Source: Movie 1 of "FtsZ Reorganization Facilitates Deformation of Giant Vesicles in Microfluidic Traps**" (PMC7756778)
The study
The authors built a microfluidic chip with narrowing PDMS traps to hold and deform giant unilamellar vesicles (GUVs), cell-free lipid compartments. The GUVs contain the purified bacterial division protein FtsZ under polymerizing conditions with GTP, and the authors test how vesicle shape and membrane tension relate to FtsZ organization.

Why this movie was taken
To follow one FtsZ-GUV as flow in the channel is changed to push it into or out of a trap, with buffer osmolarity unchanged. Left panel, green: FtsZ-YFP-mts, which binds the membrane directly through its targeting sequence. Middle, red: membrane lipid dye DOPE-ATTO655. Right: transmitted light (DIC), showing the vesicle and the trap walls, which have repeated indentations. Several confocal movies were stitched together, played at about 80x (70x if Movie 2), so time intervals are not constant. Scale bar 10 µm.

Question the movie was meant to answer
What happens to the vesicle's shape, its membrane and the FtsZ pattern as the vesicle is moved in the trap?

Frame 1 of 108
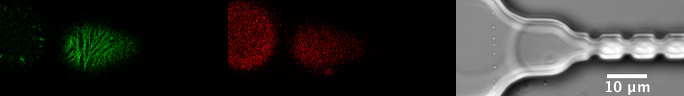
FtsZ, the tubulin relative that builds the bacterial division ring, is here polymerizing inside a lipid vesicle with no cell around it. With GTP it forms filaments that associate into bundles and turn over as GTP is hydrolysed. The membrane-targeting sequence lets FtsZ-YFP-mts bind the bilayer without its usual anchor proteins. In other reconstitutions such filaments treadmill, follow membrane curvature and can deform soft vesicles. A bilayer bends easily but barely stretches, so how far this vesicle can deform depends on its spare area and membrane tension. Flow will push it into or out of the narrowing trap, changing its shape without changing buffer osmolarity.

The vesicle now sits in the funnel, already moulded into a blunt-backed cone tapering toward the constriction, while the indented channel ahead looks empty. FtsZ is assembled into a dense set of bundles, many running across the trap axis, with oblique, crossing ones at the wide rear. Both the bundles and the lipid dye fill the outline, so the focal plane probably grazes a membrane face. Alignment around the short circumference would fit filaments following the imposed curvature, but one frame cannot prove that. A rounder vesicle waiting upstream shows only scattered FtsZ spots and short pieces, though its focal level may differ.

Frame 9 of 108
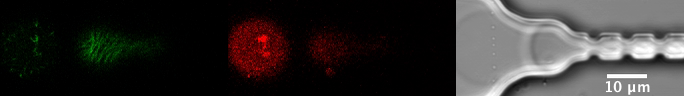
The flow is pushing the trapped vesicle deeper, and its soft bilayer yields by drawing out a slender nose through the constriction. The rear slides forward a few micrometres while the tip advances further, into the first indented segment of the channel. Most of this happens early, then the vesicle nearly stalls, probably because its spare membrane area or fixed volume resists further entry. FtsZ bundles persist across and obliquely over the body, so the network tolerates this deformation; in the nose only diffuse FtsZ is resolved. Both signals dim here while small fixed marks in the chamber also blur in transmitted light, so a changed focal level explains the loss better than disassembly.

The rounder upstream vesicle is carried forward by about 3 µm too. As its face passes over a row of small fixed marks across the funnel mouth, lipid-rich patches with FtsZ, one of them ring-like, appear along that row. They stay there while the vesicle moves, and later form an irregular line. This ties the line to a local contact with the chamber surface, which probably folds or locally deforms the membrane and gathers FtsZ, rather than to structures the vesicle carries with it. A few other spots lie away from the row, so some FtsZ patches are independent of it.

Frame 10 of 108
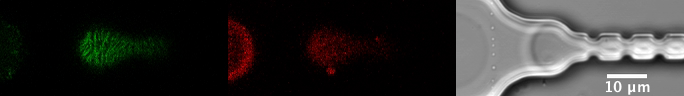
The two vesicles now respond differently. The untrapped one has drifted about 9 µm back upstream, partly out of view, while the trapped one keeps its rear in place and its nose in the first channel segment, perhaps slightly further in. The flow has probably weakened or briefly reversed, though a join between stitched recordings probably falls here and could exaggerate the jump. Wall contact, and possibly adhesion, probably holds the trapped vesicle, so its cone-and-neck shape does not relax.

With that shape held, FtsZ bundles stand out more densely and brightly, mostly across the long axis of the body, with faint cross-stripes continuing through the neck into the nose. This fits filaments persisting or reorganizing by turnover along the imposed curvature, but a sharper focus in a new imaging segment could also bring them out. The FtsZ recovery makes disassembly or bleaching a weaker explanation for the earlier dimming. A lipid-rich spot remains beside the trapped body, perhaps a bud or attached small vesicle. The free vesicle has left the row of fixed marks and its lipid patches are gone from view, as expected if they formed where its membrane touched that row, although its focal level has changed as well.

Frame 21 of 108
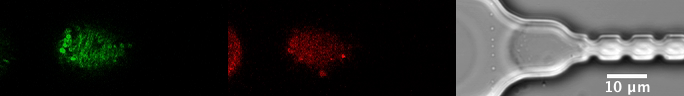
The trapped vesicle holds its shape for most of this interval, its transverse FtsZ bundles shifting and dimming slightly but persisting, then backs out abruptly at the end. Its nose withdraws about 8 µm from the channel and its rear moves back roughly 5 µm, leaving a shorter, egg-shaped body in the funnel. Flow has probably weakened or reversed, so wall contact held the earlier shape only temporarily.

The first small FtsZ ring shows at the rear in frame 20, when the rear has moved back only about 1 µm. One frame later, as confinement eases, bright FtsZ spots and rings about 1 µm across cluster at the rear with smaller ones toward the tip. The lipid outline roughens, some lipid-rich spots appear, and fine granules show near the rear in transmitted light. Shortening a vesicle at constant volume frees membrane area and lowers tension, so FtsZ can probably now bend the slack bilayer into buds or short protrusions, the rings being coated ones seen in cross-section. The chamber background and the marks in it stay unchanged across this step, so a stitching gap or refocus is an unlikely cause. Transverse bundles persist mid-body, so only part of the network has reorganized.

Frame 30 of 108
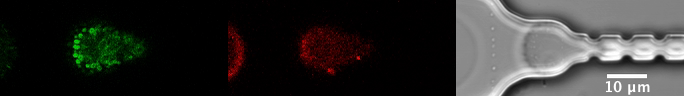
As the vesicle recoils further, FtsZ continues switching from transverse bundles to small rings. The tip withdraws and the body rounds up first. Rings and spots about 1 µm across then spread from the rear along both flanks to the front, until they line nearly the whole edge. On flat membranes the same FtsZ fusion forms rings about 1 µm wide [PMC5979038], and in deflated vesicles enclosing it rings push the membrane outward [PMC8175707]. Some filaments have therefore probably redistributed into rings by GTP-driven turnover. A band of crossing bundles remains mid-body, thinning over time, but the lipid rim strengthens clearly relative to the face, so the focal plane cuts deeper and may hide bundles on the face. The dark, granular rear in transmitted light supports real protrusions, probably coated by FtsZ and holding slack membrane.

In the last few frames the vesicle is pushed forward again: its rear advances about 4 µm and the front tapers into the funnel neck. Rings persist along the rear and flanks, with faint oblique bundles mid-body. FtsZ therefore does not revert at once with shape; perhaps tension is still too low to pull the protrusions flat.

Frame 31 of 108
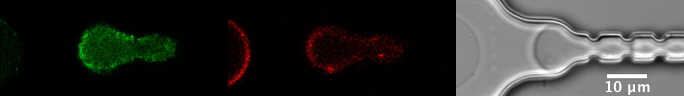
The vesicle is driven back through the constriction, and its FtsZ rings largely disappear as its surface stretches out. The nose advances about 7–8 µm, pinching at the first indentation and widening again in the channel segment beyond, while the rear moves about 2 µm. The row of rings along the rear and flanks gives way to a thin, finely spotted FtsZ layer. Together with a smoother lipid rim and a clear rear edge in transmitted light, this suggests that the longer shape has used up slack membrane and raised tension, pulling the FtsZ-coated protrusions back into the surface.

The focal plane has also moved from the membrane face toward the vesicle's middle: the lipid now forms a rim around a darker lumen, and the fixed marks in the chamber blur. A stitching gap probably lies here and may hide intermediate steps. Even so, protrusions should still show at a rim in focus. FtsZ stays on the membrane, including in the nose, but bundles lying on the upper or lower face would be out of this plane, so their absence from the interior does not show that they were lost. The even signal inside the body is probably mostly FtsZ in the lumen. A few lipid-rich spots persist, so some excess membrane may remain.

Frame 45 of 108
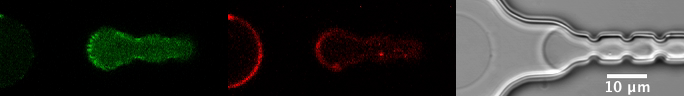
Continued forward flow lets the trapped vesicle creep deeper instead of jumping. Its nose advances about 4–5 µm into the second channel segment, its rear follows by about 2 µm and its body narrows. Lengthening at roughly constant volume demands membrane area, so the vesicle is probably drawing on remaining slack, with tension rising. The upstream vesicle drifts the same way by about 3 µm.

FtsZ becomes more ordered at the rear, where the finely spotted layer gives way to a comb of short stripes crossing the rim, present early and kept to the end. The lipid outline there stays fairly smooth, so these are probably bundles curving over the edge, though unresolved small protrusions are possible. If so, filament bundles may still wrap the faces above and below this plane, where they cannot be seen. FtsZ also becomes continuous through the neck.

One lipid-rich spot stays fixed in the channel while the nose moves past, so it may be wall-held rather than the excess membrane I suggested. On the upstream vesicle, lipid-rich patches matched by FtsZ appear briefly at the rim, then disappear, perhaps by moving out of focus.

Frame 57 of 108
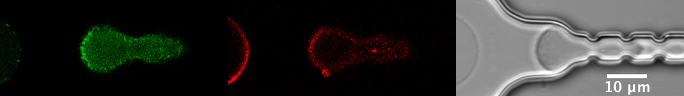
The vesicle first holds its stretched shape, then starts to back out, and its FtsZ pattern lags behind that shape change. Forward drive has probably weakened or reversed: the free upstream vesicle retreats steadily by about 3 µm, while the trapped one stays held until the last frames. Its nose then withdraws roughly 3 µm and its rear 1–2 µm, so it shortens and the rear body widens.

Shortening should release membrane area and lower tension. In keeping with this, the lipid outline looks rougher, the rear appears grainier in transmitted light, and a lipid-rich spot at the rear flank brightens and stands out, perhaps a bud of excess membrane. FtsZ keeps its short rim stripes through the pause; they then become more irregular and spot-like, without clear rings yet, so this may be an early step toward protrusions or a slight refocus.

The lipid-rich spot in the channel now retreats with the vesicle, which argues against my suggestion that the wall held it.

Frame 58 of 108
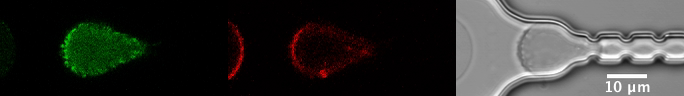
The trapped vesicle now recoils abruptly out of the constriction, and FtsZ at its rim begins to form discrete projections, as in the first retreat. The nose withdraws about 9 µm from the channel, the rear backs up 4–5 µm and the body widens into a teardrop. The upstream vesicle shifts back only about 1 µm, so the recoil probably combines weaker or reversed flow with release of the pinched neck. The background shows no sign of a join here, so the recoil is probably genuinely fast.

Rounding up at constant volume frees membrane area, and FtsZ can probably bend that slack outward. The rear stripes break into separated spots, some sitting just outside the rim, and spots also line the taper. Beads along the rear edge in transmitted light support real protrusions over a refocus alone. Clear rings are not resolved; this plane cuts through the lumen, so rings and bundles on the face would not show. A very faint strand carrying lipid and FtsZ trails from the tip toward the channel, perhaps the start of a tether.

The lipid-rich flank spot stays nearly in place while the rear moves past it, so it may be held by the wall.

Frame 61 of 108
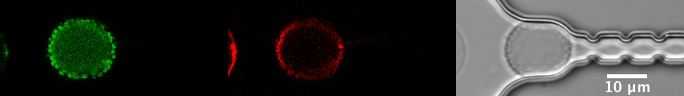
The trapped vesicle completes its recoil, and FtsZ-coated projections now ring nearly its whole rim. The nose first snaps back about 7 µm while the rear retreats 2–3 µm. After a small forward nudge, the vesicle settles back as a nearly round body in the funnel. FtsZ spots enlarge at the rear and appear at the former nose first, then fill the flanks. They survive the nudge, though they briefly crowd together at the rear. Matching beads along the edge in transmitted light favour real protrusions, probably slack membrane that FtsZ can bend outward as tension falls. Discrete FtsZ structures therefore form on this second retreat as on the first. The first was viewed at the membrane face as rings and this one at the edge as projections, and the diffuse interior signal here is probably lumenal FtsZ.

The strand from the front is now a clear, straight lipid thread running into the channel, probably a membrane tether still stuck to the wall. Weak FtsZ signal follows it over several micrometres, so the protein enters or was drawn out with the tube. The lipid-rich flank spot appears to shift back and fade, weakening my idea that the wall held it. The upstream vesicle retreats only 1–2 µm and gains a rim patch rich in both lipid and FtsZ.

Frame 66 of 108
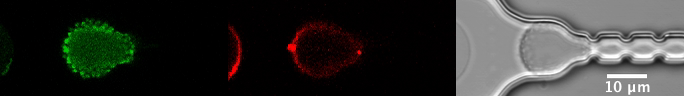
The trapped vesicle is pushed back into the funnel, but its FtsZ-coated projections survive the new shape. It first slips back about 3 µm, returns and pauses, then advances: its rear ends about 4 µm and its front about 5 µm ahead of where they began, turning the near-round body into a teardrop with its tip in the neck. The upstream vesicle shifts the same way each time, so flow reversed briefly and then pushed forward.

FtsZ spots, one briefly ring-like, still line the rear, flanks and new tip, matched by beads along the edge in transmitted light. This mild elongation needs little extra area, so slack membrane and low tension probably persist, as in the earlier gentle push. Flattening may require deeper entry into the channel.

Intense lipid spots at the rear and tip, both overlapping FtsZ clusters, may be folded membrane. The lipid thread, with weak FtsZ along it, spanned the longer gap during the backward slip, supporting a tether. It then dimmed as the tip approached the channel, leaving a short strand with FtsZ at the tip.

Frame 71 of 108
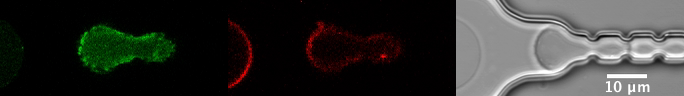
The trapped vesicle is driven through the constriction, and its FtsZ-coated projections flatten only once the nose swells into the first channel segment. Its tip creeps about 3 µm over the first three frames, then advances about 3 µm per frame; the rear follows by only about 4 µm in total. During the creep, FtsZ spots still stud the rim, with matching beads along the rear edge in transmitted light. As the vesicle lengthens rapidly, these beads fade, the flanks smooth and the rear spots shrink into short segments lying along the rim.

This gradual sequence supports my idea that deep entry uses up slack membrane and raises tension until FtsZ can no longer hold it outward. It also makes a stitching gap or refocus a weaker explanation for the first flattening, because here the flattening unfolds over several frames at one focal level. FtsZ lines the neck and nose, so flattening does not require it to leave the membrane.

The lipid-rich tip spot lags behind the advancing nose, perhaps dragged by the wall, while lipid-rich patches at the rear suggest some excess membrane remains.

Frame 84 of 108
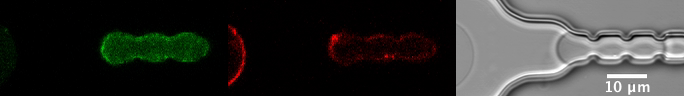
The trapped vesicle is driven to its deepest position so far, and its FtsZ settles into a smooth membrane coat without projections. Its nose advances about 8–9 µm and fills the second channel segment, while its rear follows by 5–6 µm. The rear body narrows as its contents move forward, leaving three lobes pinched at the indentations. Advance slows, makes a last step of about 1.5 µm, and from frame 78 the vesicle holds still, probably because little spare membrane remains or the drive has weakened: the upstream vesicle slips back 1–2 µm.

The short rear FtsZ segments merge into a thin, finely spotted band, and the rear edge stays clean in transmitted light, consistent with high tension keeping the membrane flat. The coat is smoother than during the first, shallower entry, which lacked this last narrowing. This plane runs through the lumen and cannot show whether bundles wrap the upper and lower faces.

The lipid-rich spot from the nose stays within 1 µm of its place while the vesicle slides past, strengthening the case for wall attachment. The rear lipid patch persists, so some membrane may remain folded. On the upstream rim, lipid patches with matching FtsZ spots come and go.

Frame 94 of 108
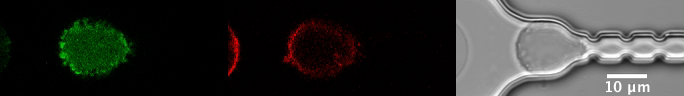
The trapped vesicle backs out of its deepest position, and FtsZ-coated projections return almost around its whole rim, the third time they follow a retreat. Through frame 93 it slides back slowly: nose and rear retreat 4–5 µm, its length barely changes and FtsZ stays a smooth coat. By frame 94 the nose has snapped back a further 14 µm and the rear 6 µm, leaving a plump, egg-shaped body in the funnel.

This contrast suggests that backward movement alone is not enough; the body must shorten, freeing membrane area and lowering tension. FtsZ already on the membrane could then bend the slack outward without rebuilding its network. The chamber background is unbroken between these two frames, so the projections probably formed within one frame interval. Beads along the edge in transmitted light and a lipid-rich bump at the rear support real protrusions. The interior shows diffuse FtsZ, as expected for a plane through the lumen.

The lipid-rich channel spot lags during the slow slide but is gone after the recoil, so any wall attachment was probably temporary. The upstream vesicle retreats only 1–2 µm, so release of the squeezed vesicle probably adds to weaker or reversed flow.

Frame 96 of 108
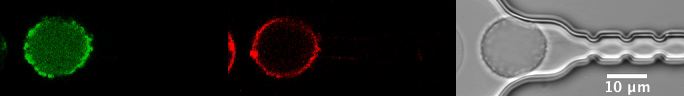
The trapped vesicle finishes backing out of the taper and rounds up in the wide mouth of the funnel, with FtsZ clusters still studding its rim. Its front first retreats about 4 µm and its rear 3 µm, finishing the shortening. The nearly round body then slides back about 6 µm as a unit. The upstream vesicle retreats only about 1 µm.

During shortening, FtsZ gathers into fewer, larger clusters, especially at the rear, perhaps because neighbouring projections crowd together as slack membrane accumulates. During the slide these become somewhat flatter along the rim, but beads remain in transmitted light, so projections probably persist. The sharper lipid rim suggests a focus nearer the equator, which could alter their apparent shape.

The lipid-rich rear bump travels with the vesicle, so it is probably folded membrane rather than something held by the wall. Two faint lipid threads reach from the front toward the channel, probably tethers left on the walls. Weak FtsZ signal coincides with the stronger one, so it carries some protein, as the earlier thread did.

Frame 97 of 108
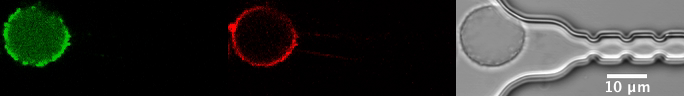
The trapped vesicle leaves the taper's grip and is carried back a further 5–6 µm as an almost unchanged sphere, also shifting about 3 µm sideways toward one funnel wall. Backward flow is probably carrying it, since the upstream vesicle has now left view.

FtsZ clusters still decorate the rim, but at the rear several have become longer, flatter segments lying along the membrane. Without further shortening, little new slack should appear, so clusters may be merging or turning along the surface; a small focus change could also do this. Beads remain along the edge in transmitted light, so some projections probably persist, and the interior stays without bundles.

The two lipid threads are now clearer and longer, slanting from the displaced front back toward the channel, which strengthens the tether idea. The lipid-rich bump moves about 4 µm around the rear toward the nearer wall, perhaps because the vesicle rolls along that wall or the bump slides in the fluid bilayer.

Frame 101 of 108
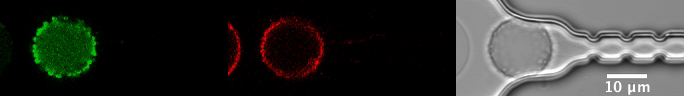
The drive turns forward again, and the vesicle comes back into the funnel mouth as an intact sphere 16–17 µm across, still covered in FtsZ-coated projections. After a last slip of about 1 µm backward it advances about 7 µm, roughly half of it in the final step, leaving the near wall and settling between both. The upstream vesicle re-enters view, confirming forward flow.

Without elongation, the membrane probably remains slack. The longer FtsZ segments at the rear give way to separate spots, matched by beads in transmitted light, so my suggested merging was at most temporary; turning projections or a focus change may have made them look continuous.

The lipid threads' far ends stay put while the front approaches, supporting anchored tethers. Weak FtsZ follows the more central thread for several micrometres, and a brighter FtsZ spot on it, overlapping a lipid spot, moves forward with the vesicle, so that thread clearly carries FtsZ. The lipid-rich bump slides another 3–4 µm around the rim, then disappears, probably turning out of focus or detaching.

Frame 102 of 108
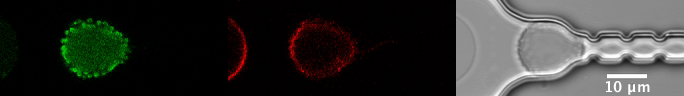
Forward flow pushes the vesicle back into the taper, and its soft bilayer moulds into an egg shape while the FtsZ-coated projections survive. The rear advances about 7 µm and the front about 8 µm, bringing the tip to the entrance of the neck. The upstream vesicle moves only 1–2 µm the same way.

The body lengthens by only about 1 µm and narrows slightly, so this shape needs little extra membrane area and probably leaves the membrane slack. FtsZ spots accordingly stay discrete along the flanks and tip, matched by an uneven rear edge in transmitted light. At the rear, one FtsZ cluster crosses the rim like a short protrusion, while a longer segment beside it lies along the membrane. This repeats the earlier gentle push, supporting the idea that flattening requires deep entry rather than mere contact with the walls.

A lipid thread still extends from the tip into the channel, now shorter and bowed, as expected if the approaching vesicle slackens an anchored tether.

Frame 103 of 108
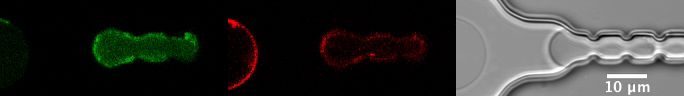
The vesicle is driven through the constriction into the second channel segment, and its FtsZ-coated projections flatten into the surface for the third time. The nose advances about 17 µm and the rear about 8 µm, so the body lengthens by 8–9 µm to about 27 µm and takes on three lobes pinched at the indentations. The upstream vesicle moves only about 3 µm the same way.

The separate FtsZ spots at the rear become a thin, slightly uneven band along the membrane, and the rear edge is clean in transmitted light. The gentle push just before left projections intact, so this contrast again supports deep elongation, which probably uses up slack membrane and raises tension. A stitching gap may hide the steps between. FtsZ remains bound around the whole outline, so the projections flatten without the protein leaving the membrane.

One FtsZ cluster persists at the nose tip, near lipid-rich patches, perhaps membrane still folded there. The lipid thread is no longer visible, possibly overtaken by or absorbed into the advancing nose.

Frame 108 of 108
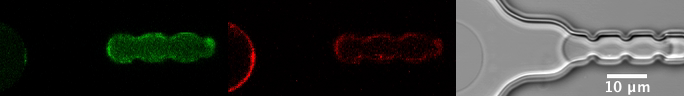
The trapped vesicle creeps to its deepest position and nearly stalls, its FtsZ settling into a smooth membrane coat. About half of the roughly 4 µm nose advance comes in the first step. The rear follows by 3–4 µm and narrows by 2–3 µm as contents shift forward, leaving three similar lobes with a narrow tip just beyond the third indentation. The upstream vesicle slips back just under 1 µm, so weakening drive probably adds to the limit set by spare membrane area.

The last rear FtsZ spots give way to a thin, continuous band, again consistent with high tension. The plane still runs through the lumen, so whether transverse bundles have re-formed on the faces by the movie's end cannot be judged.

The tip keeps its FtsZ cluster, and a short projection carrying FtsZ and lipid appears there intermittently, perhaps a remnant of the tether moving through focus. A lipid-rich spot in the middle lobe advances about 2 µm, then stops within about 1 µm of where lipid-rich spots halted during both earlier deep entries. It is probably folded membrane dragged along and then held at one place on the wall.

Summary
FtsZ polymerizes with GTP and binds the vesicle's inner membrane face, while the funnel and flow set the vesicle's shape. Because intervals vary, times are frame numbers. Up to about frame 30 the focal plane grazes the membrane face; from 31 it cuts through the vesicle's middle. At frame 1 the cone-shaped vesicle carries dense, mostly transverse FtsZ bundles, which persist as its nose enters the channel (9–10). As it backs out and rounds up (20–30), FtsZ rings and spots, about 1 µm across, spread along the rim while bundles thin to a mid-body band. In the next, longer shape FtsZ is a thin coat (31–45). The cycle then repeats, viewed at the edge: projections return on recoil (58–61), survive a gentle push (66), flatten on deep entry (71–84) and return again (94). They stay on the rounded vesicle in the funnel mouth (96–101) and through another mild push (102), then flatten in the channel (103–108). Probably, shortening at near-constant volume frees membrane that FtsZ can bend outward, while elongation uses up this slack and raises tension until projections are pulled flat.

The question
The movie answers this partly. The shape response is clear: the vesicle changes reversibly between a sphere (96–101), an egg or teardrop (66, 102) and a three-lobed sausage (84, 108), without visible rupture. FtsZ also responds clearly: along the rear rim its unevenness (relative variation) is about 0.25–0.35 when the vesicle is short (59–67, 94–102) and 0.11–0.17 when deeply stretched (74–93, 103–108). Beads in transmitted light support real protrusions. The recoils at 21, 58 and 94 show no sign of falling on a stitching join; joins probably fall near 10, 31, 45 and 61. A companion recording shows the same switching repeatedly (0.10–0.16 in settled stretched shapes, about 0.23–0.39 when short), and in another, with a clock, lipid tufts appear or vanish within about 30 s of a shape change. Tension and membrane area were not measured, so their role is inferred. The bundle-to-ring switch is seen directly once; whether bundles return cannot be judged, because the plane had moved off the face. Without an FtsZ-free control, these movies cannot prove that FtsZ forms the projections, though FtsZ rings deform deflated vesicles outward in related work [PMC8175707].

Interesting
1. Projections survive mild pushes (66, 102) but flatten after deep entry (71–84), and at 84–93 backward sliding without shortening leaves the coat smooth. This could mean a tension threshold that FtsZ bending cannot exceed. I am fairly confident of the pattern, less of the cause. Stepwise pushes with a tension-sensitive dye, plus FtsZ-free vesicles, would test it.

2. Rings begin at the rear just as it moves back (20–21), while bundles remain mid-body, so both forms coexist in one vesicle. Low tension may favour rings; alternatively, local FtsZ density may matter, since on flat membranes the same protein forms rings only over a narrow density range [PMC5979038]. Confidence is low to moderate. Z-stacks through repeated pushes, with membrane-bound FtsZ measured against lipid, would separate these and show whether bundles re-form.

3. Lipid threads link the retreating vesicle to the channel (59–66, 96–102), and weak FtsZ signal follows them, at roughly 0.1–0.3 of the lipid signal compared with 0.3–0.5 at the vesicle rim. They are probably wall-anchored tethers containing FtsZ; in other work FtsZ added outside vesicles also enters pulled tubes and coils them [PMC8175707]. I am fairly confident that FtsZ is present, but not whether it is filamentous. Pulling tubes of known radius while measuring the FtsZ-to-lipid ratio, and varying wall passivation, would test this.

